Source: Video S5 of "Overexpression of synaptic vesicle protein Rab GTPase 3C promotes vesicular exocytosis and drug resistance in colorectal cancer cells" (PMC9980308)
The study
The authors raise or lower the level of RAB3C, a small Rab GTPase involved in membrane trafficking, in human colorectal cancer cell lines, and examine vesicle formation, exosome release and drug response.

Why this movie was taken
It belongs to the nanoparticle tracking analysis (NTA) of the knockdown model. No cells are in view: the sample is extracellular vesicles from DLD-1 cells carrying the second RAB3C shRNA (shRAB3C-2). Companion videos show control and shRAB3C-1 samples. Exosomes were purified from serum-free conditioned medium and, for NTA, diluted 1:100 in particle-free PBS. The instrument was a NanoSight NS300 with a 488 nm laser and sCMOS camera; bright spots in NTA are light from individual particles. The paper does not say whether these particles were dye-labelled. Single greyscale panel, 10 s clip; no scale bar or printed clock. The frames carry no label, so the sample identity rests on the file's caption.

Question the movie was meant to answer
How many particles are in the shRAB3C-2 sample, and how do they move?

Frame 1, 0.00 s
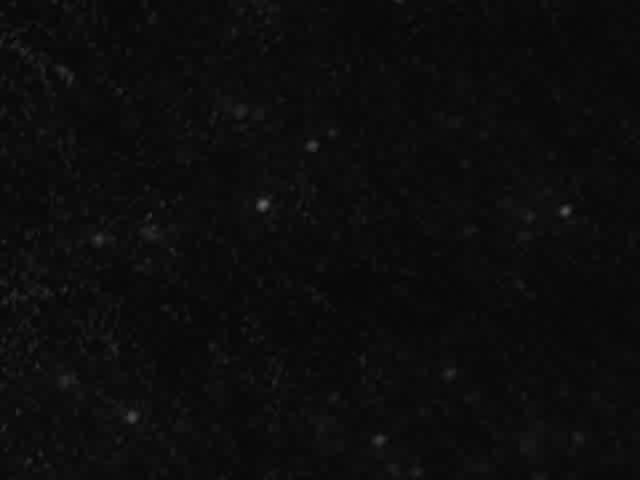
Extracellular vesicles shed by RAB3C-depleted DLD-1 cells are suspended here in buffer, away from the cells that made them. Exosomes form as intraluminal vesicles inside multivesicular endosomes and leave the cell when those endosomes fuse with the plasma membrane. Rab GTPases guide the transport, docking and fusion of membrane carriers, and RAB3 proteins are best known from regulated secretion, so losing RAB3C could plausibly change how many vesicles get out. A free vesicle has no motor and is jostled by water molecules; smaller ones diffuse faster, which lets NTA turn each track into a hydrodynamic size and the count into a concentration.

At this moment the suspension is sparse: about five particles stand out clearly, with perhaps ten fainter or blurred ones among them, mostly well separated. The spots are diffraction-limited light, not vesicle outlines. Brightness varies, probably through differences in size, composition and depth, since soft spots are likely out of focus; protein aggregates could look the same. The fine grain at one side cannot be counted securely as vesicles. One frame shows no motion, and sparseness alone cannot be credited to the knockdown, because the sample is diluted and the control is not in view.

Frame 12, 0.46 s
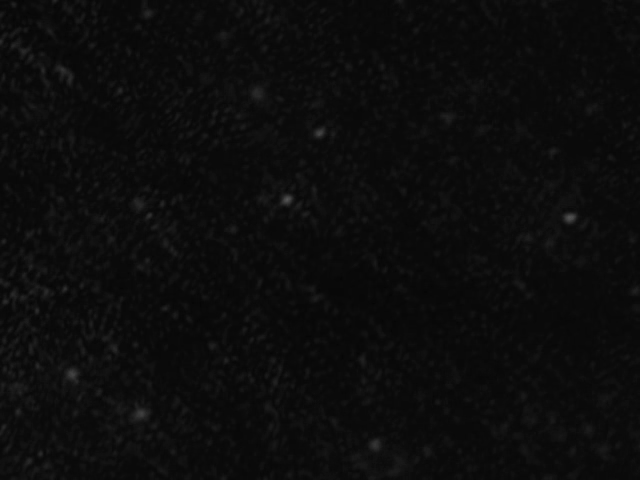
The vesicles are now wandering independently, as expected of free particles jostled by water. Two near the middle of the field move roughly the same way overall, one almost sideways and the other mostly upward. The bright one at the far side and the one near the lower edge each drift one way, then reverse within half a second, which a steady current alone would not produce. Six of the eight I can follow do end up displaced toward the same side, so a weak bulk drift may be added to the diffusion; this interval is too short to separate them.

Step lengths differ: a faint particle travels farther than the bright one at the far side, consistent with smaller size, though one short track cannot size a vesicle. Two dim particles fade out, probably by diffusing out of the focal depth rather than breaking up. The patch and much of the grain along one side stay put, so they are more likely stuck material or background scatter than free vesicles.

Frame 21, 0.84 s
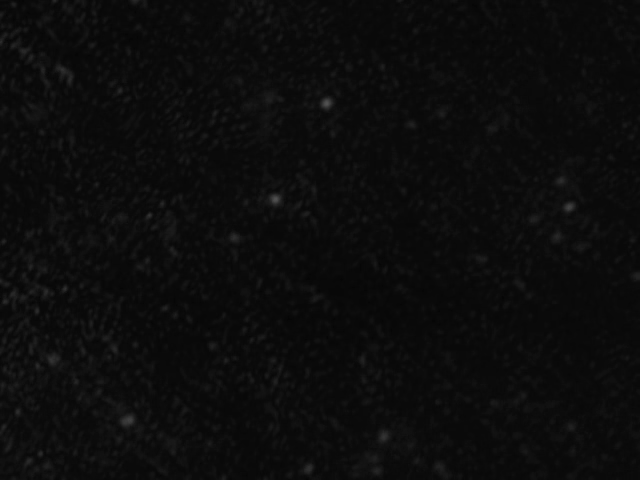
The vesicles keep diffusing, and two neighbours near the lower corner give the best evidence so far that random motion dominates. One barely moves at first, then heads steadily outward and upward while dimming. The other drifts the same way, then turns back and downward, so by the end the two are moving in opposite directions, which a shared current alone cannot explain. Near mid-field, one bright particle climbs quickly while the one below it slips sideways. Net sideways steps are mixed, but about fifteen particles end higher and only four lower, so a weak upward drift is probably added to the diffusion: averaged over all of them, it is about 1.5% of the field height in this third of a second.

Particles also trade places in depth. Two soft ones fade, a dim one below the central particle brightens, and faint spots become clearer around the bright one at the far side. These are probably vesicles crossing the focal layer, not bursting, dividing or clustering. The visible count thus fluctuates within a second, so concentration must be averaged over many frames.

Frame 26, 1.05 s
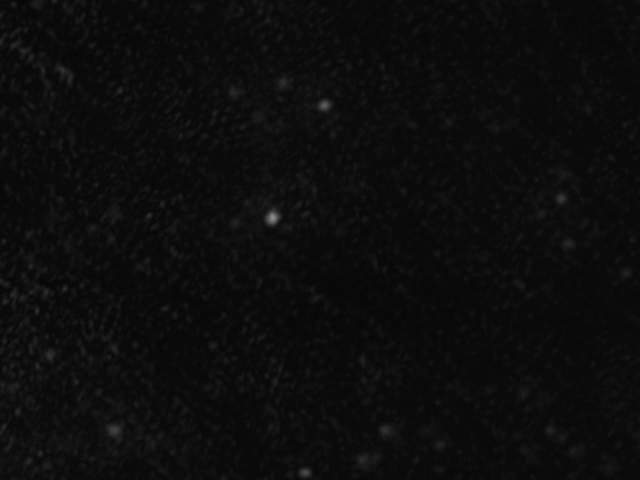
The vesicles keep diffusing, and these few steps are too few to confirm or dismiss the upward drift. The central particle sinks while its dim neighbour, just below and to one side, rises and fades. The upper bright particle hardly shifts, and the brighter of the lower-corner pair moves down and outward. Twelve particles nevertheless end higher against eight lower, an imbalance chance can easily give. Most clear particles end slightly toward the grainy side, but a few go the other way, so a weak sideways current is also possible.

The central particle moves in uneven steps: a short drop, near standstill, then a larger drop. This fits the random sum of water-molecule impacts and needs no change in the vesicle. It also brightens steadily, probably by moving nearer the focal plane or into stronger laser light, not by growing or fusing, since nothing visibly merges with it. Two soft particles become clearer above it as a faint one fades near the far side. That exchange through depth cannot reveal RAB3C's effect on release.

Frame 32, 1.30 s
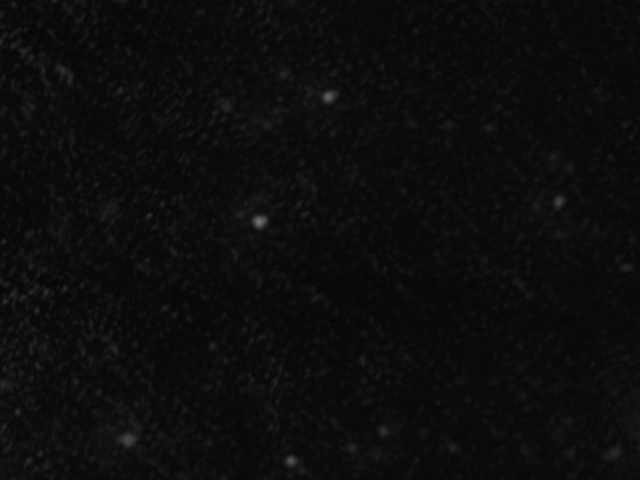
The vesicles are still diffusing, and their paths now weaken the idea of a sideways current. The low particle nearest the grainy side moves away from that side, while the one at the lower edge stalls, then climbs and heads toward it. The central particle also slips toward the grainy side, mostly in its last steps, but the upper bright one climbs slightly the other way. A neighbour near the lower edge dips and returns almost to its start, so little net movement does not mean it is stuck.

The central particle stops brightening and dims, which favours a change of depth or illumination over growth. A dim particle beside it now lies closer, but they stay separate, so nothing shows binding or fusion. The two soft particles above it part vertically and fade, and so does the one below the far-side particle, while a faint one in the lower far corner sharpens. Probably, vesicles are still exchanging through the focal layer.

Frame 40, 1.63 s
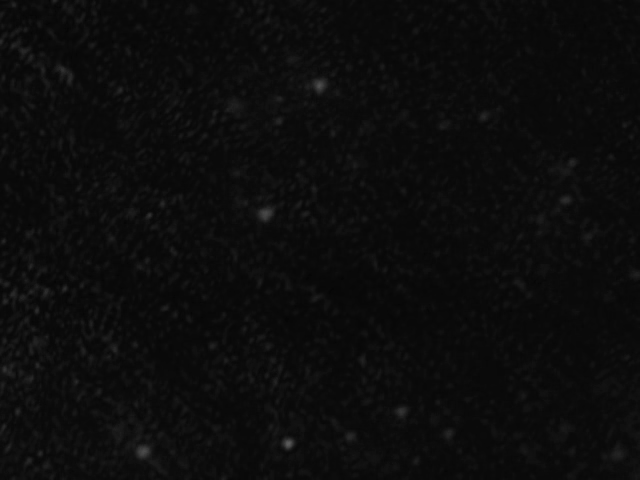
The vesicles are still diffusing, and a weak upward drift shows again beneath their individual paths. About twelve particles end higher and five lower, including, among the risers, the upper bright one, the central one and the cluster near the lower edge. The low particle nearest the grainy side moves outward and down, as it can when its own random steps exceed the shared drift. Sideways steps lean slightly away from the grainy side, which further weakens a current toward it. The fluid may be creeping upward through residual flow or slight convection. Laser heating is a less certain cause, since in another NTA set-up stronger laser light drove particles mainly through depth without raising in-plane drift (PMC8478152). NTA must subtract such shared motion when sizing particles.

The central particle rises toward the grainy side, then reverses sideways and sinks slightly, as a random path can. It keeps dimming, probably through a change of depth, and its faint neighbour is no longer distinct; without brightening, nothing supports fusion. Nearer the grainy side, a diffuse particle briefly sharpens and then fades, probably crossing the focal layer.

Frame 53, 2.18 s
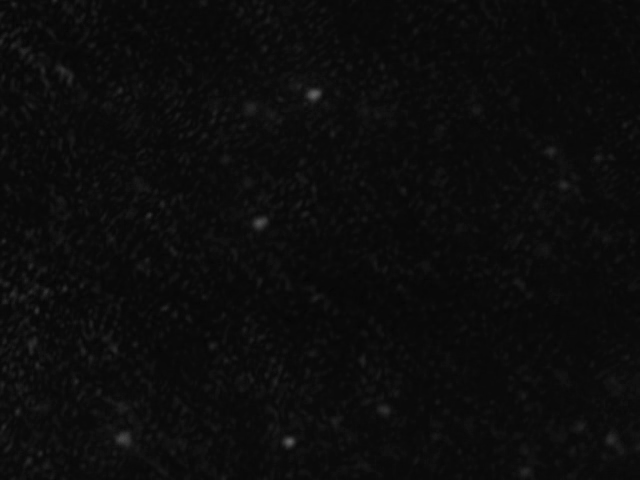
The vesicles keep diffusing, and the weak upward drift persists on average although some of the brightest particles move against it. The upper bright and central particles sink, while the low one nearest the grainy side climbs; over all trackable particles, nine end higher and five lower. Twelve end nearer the grainy side and only three farther, so a slight sideways bias is possible again, although a soft one beside the upper bright particle goes the other way. A slow current of this size is easily hidden in any single path by random steps.

The particle at the lower edge shows why NTA needs many steps: it wanders out, dims, then returns almost to its starting point and recovers its brightness. The central particle makes a similar but lower loop, also dimming and recovering. That reversibility favours movement through depth or uneven laser light over growth or breakdown.

Near the far side, two dim particles close until their spots nearly overlap, then separate. They probably passed at different depths; lasting binding or fusion is unsupported, though such crossings can make a tracker swap identities or undercount. None of this isolates an effect of RAB3C loss.

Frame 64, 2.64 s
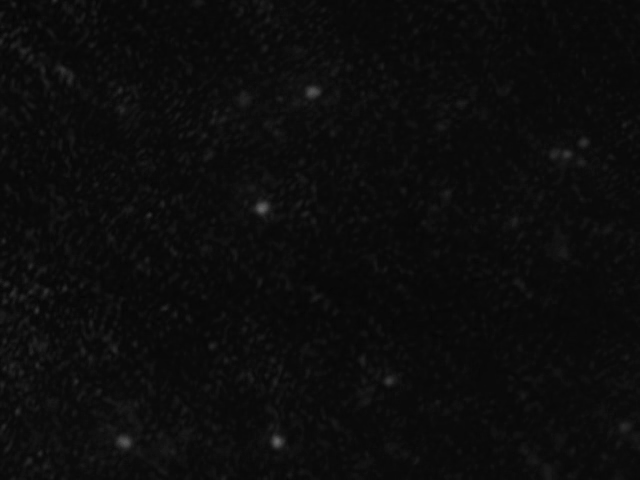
The vesicles keep diffusing, and near the far side a random gathering forms. The lower of two dim particles climbs rapidly until it sits beside the other, which stays almost level, while a third slips in from farther out. Their spots remain distinct in a tight group, so nothing shows fusion. Random wandering is enough to explain the approach, and a lasting aggregate would have to move as one from here on.

The sideways bias in my last note does not hold: the lower-edge particle moves toward the grainy side, but several others edge the opposite way. Vertical motion is lopsided instead. The central particle and the dim one near the lower edge climb clearly, the upper bright one loops back close to its start, and the low one nearest the grainy side barely shifts. Of all the trackable particles, eleven end higher and two lower, with an average rise of about 2% of the field height in half a second. Chance alone would rarely give that, so a weak shared upward drift probably adds to the random steps; individual particles can lag because their own steps are larger. NTA must remove this shared part before a long climb can be read as a smaller vesicle.

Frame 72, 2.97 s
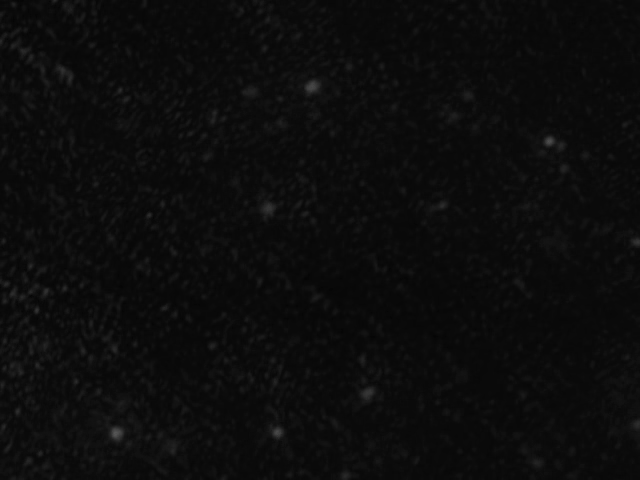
The vesicles keep diffusing, and the far-side gathering now loosens, as expected of a chance encounter rather than an aggregate. One member brightens as it moves up and toward mid-field, another sinks away below it, and the outermost fades. A dim particle still lies close to the brightened one, so I cannot exclude a loosely attached pair, but the group as a whole is not moving as one.

The central particle slips down toward the grainy side, turns back, and finishes near its starting height but much dimmer and softer. It has probably left the focal layer; net movement within the image misses its motion in depth. The low particle nearest the grainy side also sinks first, then climbs, while the dim one near the lower edge moves down and toward the grainy side. These divergent paths again argue against a dominant current.

A particle also appears at the far edge, probably entering from outside the view. Such arrivals and departures shorten tracks, making individual size estimates less certain.

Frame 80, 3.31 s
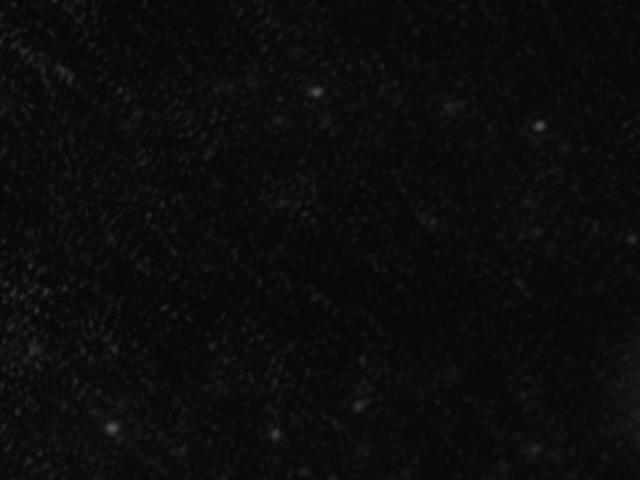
The vesicles keep diffusing, and the far-side pair I could not rule out in my last note now comes apart. The bright member climbs and moves toward mid-field while its dim neighbour lags behind and fades, so a stable attachment is unlikely.

The central particle disappears within about a tenth of a second and does not return. Because it had already been softening, it has most likely left the focal layer rather than ruptured. Several other particles also dim, including the soft one beside the upper bright particle, so fewer are distinct. This is turnover through depth, not loss from the sample.

The lower-edge particle swings sideways toward the grainy side and returns almost to its start, while the upper bright one sinks and the low one nearest the grainy side rises, again without a common flow. In mid-field, a faint particle becomes two-lobed and sinks slightly with both lobes together. It could be two close vesicles or one out of focus; the frames cannot tell which.

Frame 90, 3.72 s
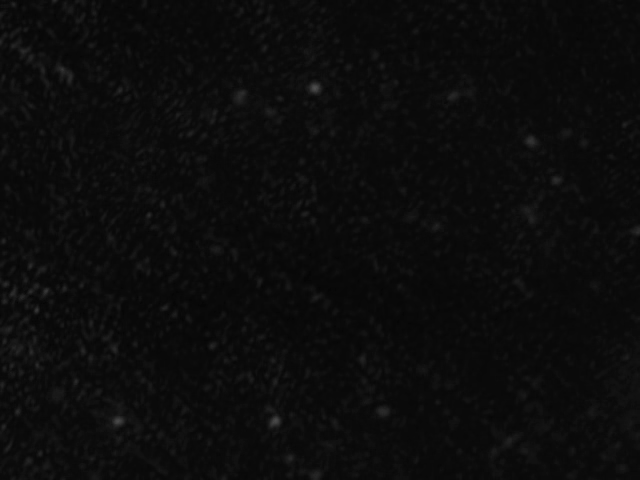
The vesicles keep diffusing, and their paths again show no shared flow: the bright far-side particle reverses its earlier climb, sinking toward mid-field, while the lower-edge particle rises, mostly in one quick step. The upper bright one wanders toward the grainy side and comes back almost to its start. The dim particle near the lower edge travels farther, moving steadily away from the grainy side.

Movement through depth continues to change which particles can be counted. A soft one between the upper bright particle and the grainy side sharpens as it drifts outward, and a dim one below the far-side particle becomes clearer, while one in the lower far corner fades. The dip in distinct particles noted last time is therefore partly reversed, as expected of turnover rather than loss.

In the two-lobed mid-field spot, the upper lobe fades while the lower persists faintly. Independent fading slightly favours two vesicles at different depths, but the signal is too weak to decide.

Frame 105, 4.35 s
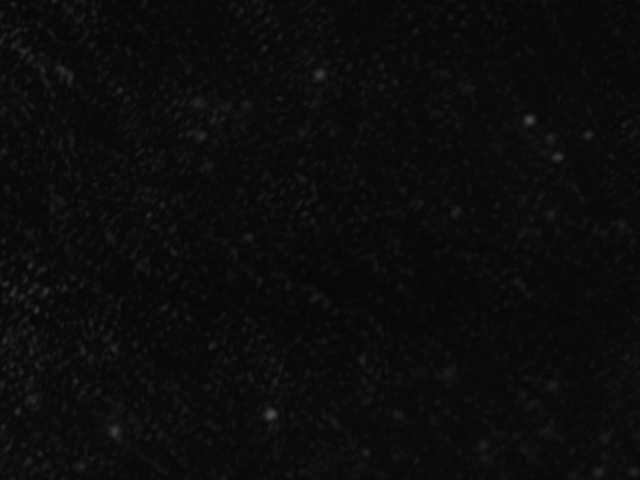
The vesicles keep diffusing, but upward motion is again common. Near the far side, the bright particle and the dim one below it both climb, and a third brightens farther out as it rises too. The first two end almost as far apart as they began, yet their gap widens and then closes on the way, so they are not bound. The rise is not peculiar to these neighbours: over the whole field about fourteen particles end higher and seven lower, which fits a weak shared drift better than convection in one corner. The low particle nearest the grainy side sinks slightly, as random steps allow against so slow a drift.

The soft spot below this group resolves into two faint, separated spots, most likely two vesicles that had overlapped in projection. A dividing vesicle would look similar but is improbable in plain buffer.

The soft particle near the grainy side travels farther toward it while fading, and the dim one near the lower edge nearly disappears. Several faint ones become visible in the lower far corner, so turnover through depth continues, with no sign of net loss.

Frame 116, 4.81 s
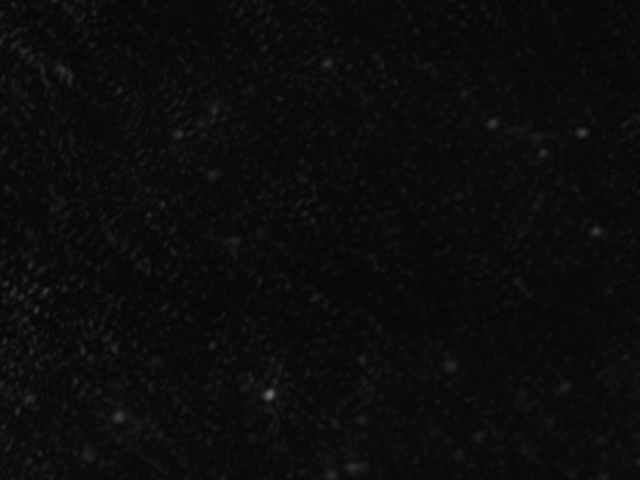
The vesicles keep diffusing, and the joint climb near the far side in my last note does not continue. The bright particle there first sinks and dims, then slips toward mid-field and sharpens again. The dim one below it sinks, then jumps up, while the outermost rises and falls back almost to its starting height, brightening on the way. The widening gap between the bright and outermost particles shows that they move separately. Upward motion appears elsewhere instead: the upper bright particle, the lower-edge one and the low one nearest the grainy side all end higher. The lower-edge particle climbs over several steps, then stalls, so a steady drift alone would not explain its path.

Depth turnover continues as a blurred far-side particle sharpens while moving inward, and the soft spot below the original group fades. Two particles also become visible at the bottom edge, probably entering from outside the view. These exchanges change which vesicles can be counted, without showing any change in concentration.

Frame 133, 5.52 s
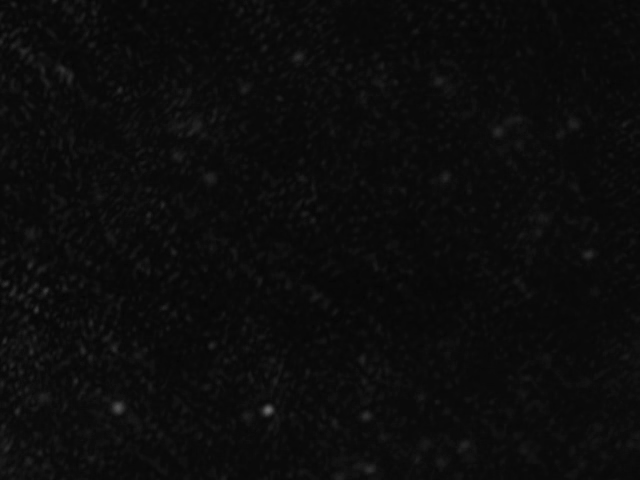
The vesicles keep diffusing, and over this interval their average rise is too small to tell from chance. The low particle nearest the grainy side sinks, then turns and climbs past its starting height. Meanwhile the lower-edge one swings toward the grainy side, returns almost fully, and ends lower. The upper bright particle moves little until a run of steps toward the grainy side in the last fifth of a second. A steady current alone cannot produce these turns.

The far-side group fades: the bright particle and the outermost both dim, and the one between and below them is lost from view. The upper bright particle stays visible, and the two low particles stay clear, one of them brightening. This argues against a general fall in laser power and favours movement out of the focal layer, perhaps helped by local flow in depth. As replacements, a faint particle in mid-field climbs into clearer view, while one near the lower edge sharpens. The pair at the bottom edge comes closer but remains two separate spots before one fades, so binding is unsupported.

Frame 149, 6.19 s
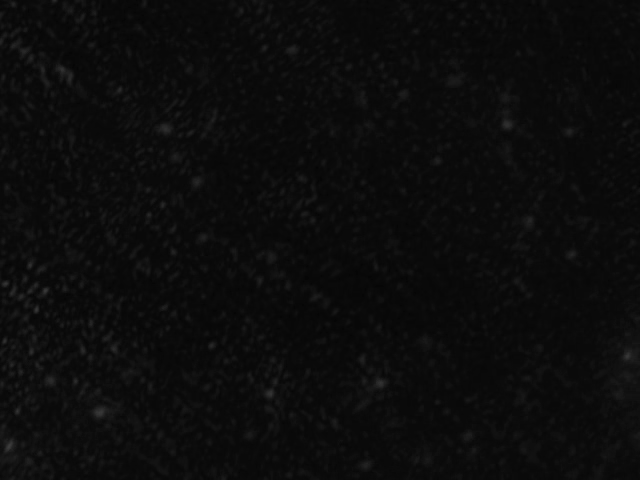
The vesicles keep diffusing, and two near the far side give a clear example of a chance crossing. As the bright one climbs, a faint neighbour slips in until their spots nearly merge and briefly brighten, probably because their light adds together; they then part vertically. The separation argues against fusion, but I cannot say which vesicle is which afterwards, exactly the identity error that can corrupt an NTA track.

Paths elsewhere remain unshared. The upper bright particle swings toward the grainy side and returns most of the way, while the lower-edge one sinks, then climbs. Its dim neighbour hesitates, then moves rapidly upward and away from the grainy side. Several others end nearer that side, so a weak bias cannot be excluded.

The two low particles that stayed clear last time now dim as that neighbour brightens, which fits depth exchange rather than failing light. One particle drifts in at the far edge, while another appears, vanishes and reappears, or is replaced, at the opposite edge.

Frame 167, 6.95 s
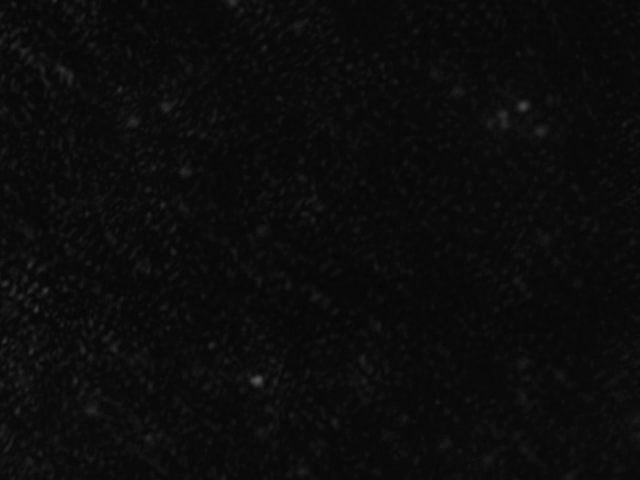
The vesicles keep diffusing, and another loose gathering forms near the far side. The bright particle first moves outward, then climbs and turns back slightly, while the outermost slips in to lie just below it. On their mid-field side, faint particles sharpen into a two-lobed spot whose lobes change orientation within about a tenth of a second. That could be two independent vesicles or a tumbling pair; such a short view cannot decide, and the changing gaps show that the group does not move as one.

Elsewhere, depth turnover is rapid. The dim neighbour that brightened last time climbs and fades from view. The lower-edge particle fades almost to nothing for about a third of a second, then becomes bright again; a faint spot stays at the same place throughout, so this is probably one vesicle leaving and re-entering focus, not a replacement. The upper bright particle dims, and two soft spots finish nearby without a secure match. The outermost far-side particle ends almost level, but averaged over all particles there is a small net motion upward and toward the grainy side, consistent with a weak shared drift under the random steps.

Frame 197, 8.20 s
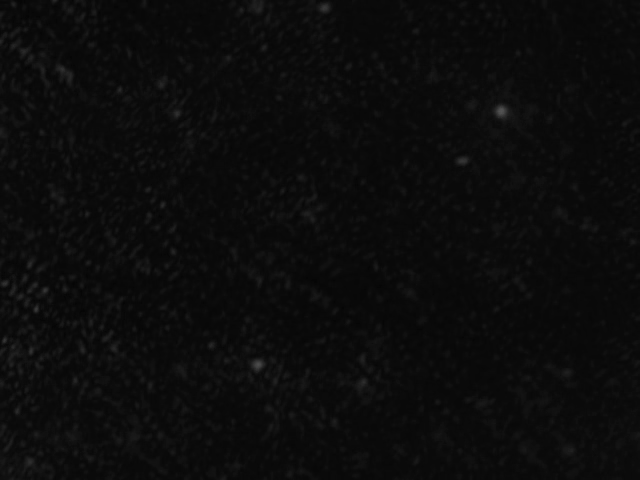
The vesicles keep diffusing, and last time's far-side gathering breaks up while two of its spots linger as a close pair. They touch, separate sideways, swing to a diagonal, then overlap into one elongated and finally one round, bright spot. The changing gap weakens the rigid tumbling-pair idea. The round spot carries about as much light in total as the two did apart, which favours overlap over one vesicle leaving focus; brief attachment cannot be told from mere overlap here. A dim particle now lies below it, but its distance from the pair makes it more likely a new arrival in the focal layer than an escaped partner.

The lower-edge particle climbs and drifts outward, then returns sideways, while one near the top edge moves away from the grainy side before climbing and sharpening. Both end higher. The far-side bright spot ends slightly lower, but the average over all trackable particles is clearly upward, about 3% of the field height in this 1.25 s, so slow shared drift continues under the random steps. The low particle nearest the grainy side sinks outward and fades, and two soft ones above it converge, blur and dim, continuing the turnover through depth.

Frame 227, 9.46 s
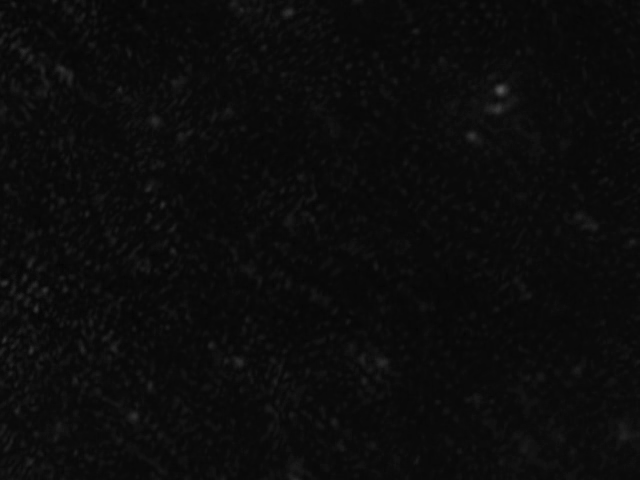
The vesicles keep diffusing, and the round far-side spot left open last time separates into two, so permanent fusion and one partner simply leaving focus both look unlikely. The spot first stretches vertically, then its lobes part diagonally, overlap again and end clearly apart. These particles stay near each other for over a second, so a loose tether or brief sticking remains possible, but the changing gap argues against a rigid aggregate. The dim particle below them climbs and brightens to form a short row with the pair, then sinks and fades without joining.

The lower-edge particle, the top-edge one and a soft one in the upper grainy region all end nearer the grainy side, while the dim far-side particle moves outward, so any current is weak or uneven. As the lower-edge particle dims, another becomes clear in the low grainy corner. With the clip nearly over, the field remains sparse, and turnover through depth explains the fluctuating count; RAB3C's effect on release needs the matched control.

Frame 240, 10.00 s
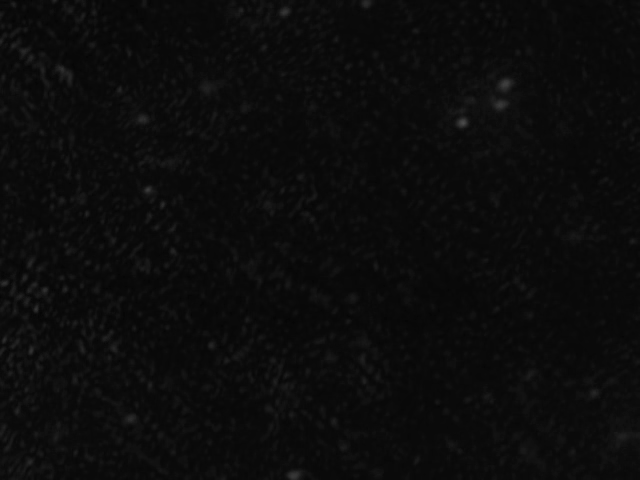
The vesicles are still diffusing as the clip ends, and the far-side pair stays close without merging. The upper one climbs, slips over to the mid-field side of its partner, then swings back outward. The gap widens and narrows but ends near its starting size, so a loose tether remains possible, while a rigid aggregate is unlikely. The dim particle below them, which I last described as fading, climbs toward mid-field and brightens, probably returning to the focal layer. In the lower far corner another sinks outward, and two soft neighbours in the upper grainy region move apart sideways, so no single current carries them all.

The lower-edge particle and a diffuse one beside it fade, while particles sharpen at the bottom edge and in the grainy region and another appears at the top edge. The sample therefore stays sparse with constant turnover; whether RAB3C loss lowers release requires averaged counts and the matched control.

